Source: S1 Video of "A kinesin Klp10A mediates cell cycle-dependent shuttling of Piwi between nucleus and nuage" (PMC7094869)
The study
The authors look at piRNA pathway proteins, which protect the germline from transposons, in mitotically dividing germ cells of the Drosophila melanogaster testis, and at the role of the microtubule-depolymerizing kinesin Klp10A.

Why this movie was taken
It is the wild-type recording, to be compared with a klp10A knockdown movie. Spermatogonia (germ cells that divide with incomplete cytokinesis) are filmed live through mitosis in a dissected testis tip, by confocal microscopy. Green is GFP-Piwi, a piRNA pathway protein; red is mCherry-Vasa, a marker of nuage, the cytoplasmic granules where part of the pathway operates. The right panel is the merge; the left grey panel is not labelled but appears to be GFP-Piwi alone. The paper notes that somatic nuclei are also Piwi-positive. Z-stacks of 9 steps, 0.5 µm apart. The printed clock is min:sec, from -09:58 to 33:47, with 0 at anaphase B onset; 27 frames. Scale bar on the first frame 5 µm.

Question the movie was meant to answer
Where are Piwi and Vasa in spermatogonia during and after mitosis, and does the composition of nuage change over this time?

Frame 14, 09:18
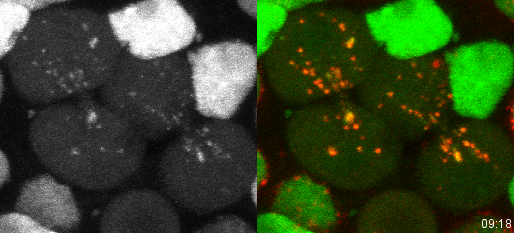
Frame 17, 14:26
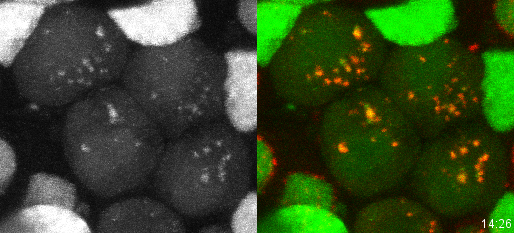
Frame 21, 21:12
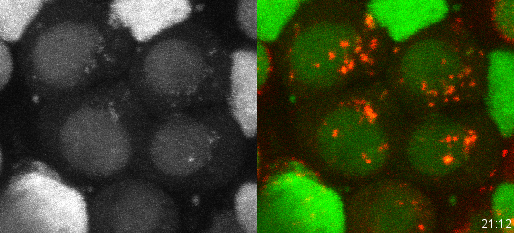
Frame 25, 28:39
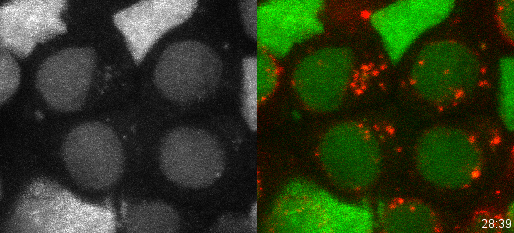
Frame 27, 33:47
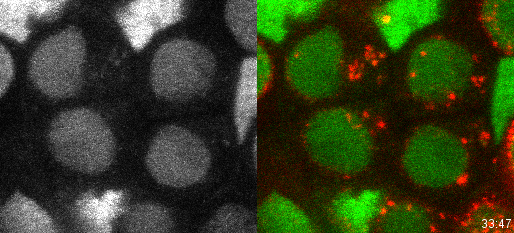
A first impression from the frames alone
Nuage keeps its Piwi for minutes after nuclear import starts, then loses it quickly. Seen: Piwi-richer nuclear zones appear by 12:35-14:26, yet granules stay Piwi-rich to about 16:13. They then dim between 18:08 and 23:45 while Vasa stays. Established: a simple binding equilibrium with the cytosol would make granule Piwi follow the falling cytosolic pool. Inference: the lag suggests slow binding partners, or a gated release step such as piRNA loading, a cell-cycle modification, or disassembly of spindle-remnant microtubules. The delay between mitotic exit and release could be a work period in which Piwi is loaded. Bleaching contributes but does not easily explain nuclei keeping their signal.

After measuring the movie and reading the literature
Nuage Piwi mostly falls along with cytosolic Piwi
After these fly germ cells divide, Piwi in the cytoplasmic granules falls nearly in step with Piwi in the surrounding cytosol in all four daughters; a lag of a minute or two is possible but not established, and the apparent sudden loss is partly a jump between two frames.

In Drosophila spermatogonia Piwi joins Vasa in nuage during mitosis and afterwards returns to the nucleus. The first reader saw nuage stay Piwi-rich after import began, then lose Piwi quickly, and inferred slow or gated release. The tests that would decide cause (FRAP, raw volumes, import block, loading-defective Piwi, acute microtubule loss) cannot be run on this movie, and the lag fit that could be run did not hold up.

The order of events is right in 4 of 4 daughters of the one cyst: nuclei exceed cytosol from 10.9-14.4 min while granules are still Piwi-positive, and most granule Piwi is gone by about 24-26 min. Held and then dropped is not right. S1 frames were contrast-stretched by different amounts, which keeps Vasa and nuclei looking steady. After undoing it, granule Piwi at f18-20 is 0.67-0.80 of f14-16 in 4 of 4 cells, beside 0.55-0.66 for cytosol. The sharpest step, 19:53 to 21:12, comes with dimmer Vasa, brighter nuclei and lower red contrast; corrected for these, the granule/cytosol ratio shows no abrupt break.

Is there a small lag? The in-frame granule/cytosol ratio rises before the step, in 4 of 4 cells with the whole Vasa mask but 3 of 4 with fixed pixel number. Half-loss trails the cytosol by 0.6-2.8 min, yet all four half-times fall at the jump. A lag model wins on the mean, in three cells and after jump correction, and loses in the fourth cell, without frame 20, and in pre-jump frames. So a delay is possible, not shown.

S3, one wild-type division, keeps bright granules in 2 of 2 daughters for more than ten minutes after nuclei are twice as bright as cytosol, but total granule signal declines gradually. In klp10A RNAi granules stay positive in 3 of 3 measured S2 daughters, although they too dim.

The simplest reading is that import drains the cytosol and nuage Piwi follows by exchange. S1 says nothing about loading, modification or microtubule timing.

The paper already reports retention, release, the need for Klp10A and microtubules, and the loading idea, with time counts in S10 Fig and fading granules in Fig 5C. What remains is a weak kinetic comparison, and a warning that S1 should not be quantified as displayed.

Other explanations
1. Kinetic release delay of a few minutes. For and against as above. About 45%, not exclusive of a near-equilibrium fall.
2. Focus or acquisition jump at f20-21 plus display rescaling makes loss look abrupt. For: Vasa falls and nuclei rise in the same step, spacing changes, correction removes the step. Against: Piwi/Vasa still falls from 0.57 to 0.17 over f19-26, so loss is real. About 85% that it contributes to the abruptness; under 5% that it is all of the loss.
3. Photobleaching. Nuclei keeping their signal is weak evidence against it, since display stretching and import prop up nuclei. Against it as sole cause: granule/nucleus ratios fall within single frames. A bleach rate could not be measured: diffuse signal went 53 to 49 over f1-7, then up to 60 at f11. Contributes.
4. Gate by piRNA loading or cell-cycle modification. Untested; 5-10%.
5. Microtubule-remnant gate. The paper's klp10A RNAi and mad2 plus colcemid data support a requirement for release. S1 has no tubulin channel and cannot test timing; granules also dim in RNAi S2.

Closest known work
Nearest: PMC7094869 (source, opened). Same: this movie, Piwi in mitotic nuage, release and nuclear return, delay in klp10A RNAi, loading idea. Left as new: only the comparison of granule with cytosolic Piwi in time, and the finding that display scaling changes in S1. PMC7577429 (correction, opened): repaired figure links only. PMC9934293 (opened, passages): nuclear speckle proteins in mitotic interchromatin granules, another case of nuclear proteins held in cytoplasmic granules during mitosis; no Piwi. PMC8249470 (search abstract only): loading triggers Aub methylation, different protein. PMC11920827 (search abstract only): yeast proteasome condensates dissolve with reimport within minutes.

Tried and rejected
Displayed intensities at face value: rejected, level spacing changes. Grey panel as another channel: rejected, equals merge green, r = 0.998. Local-background bias: shifted-mask control near zero. Saturable binding: no better than proportionality with baseline, AICc 11.5 v 10.0. Lag model as a firm result: withdrawn, it fails without f20, in pre-jump frames and in cell C, although it wins in A, B, D and after jump correction (-6.3 v 1.2). S3 flat hold from the 60 brightest pixels: not supported by summed signal. Bleach factor from pre-anaphase medians: not obtainable.

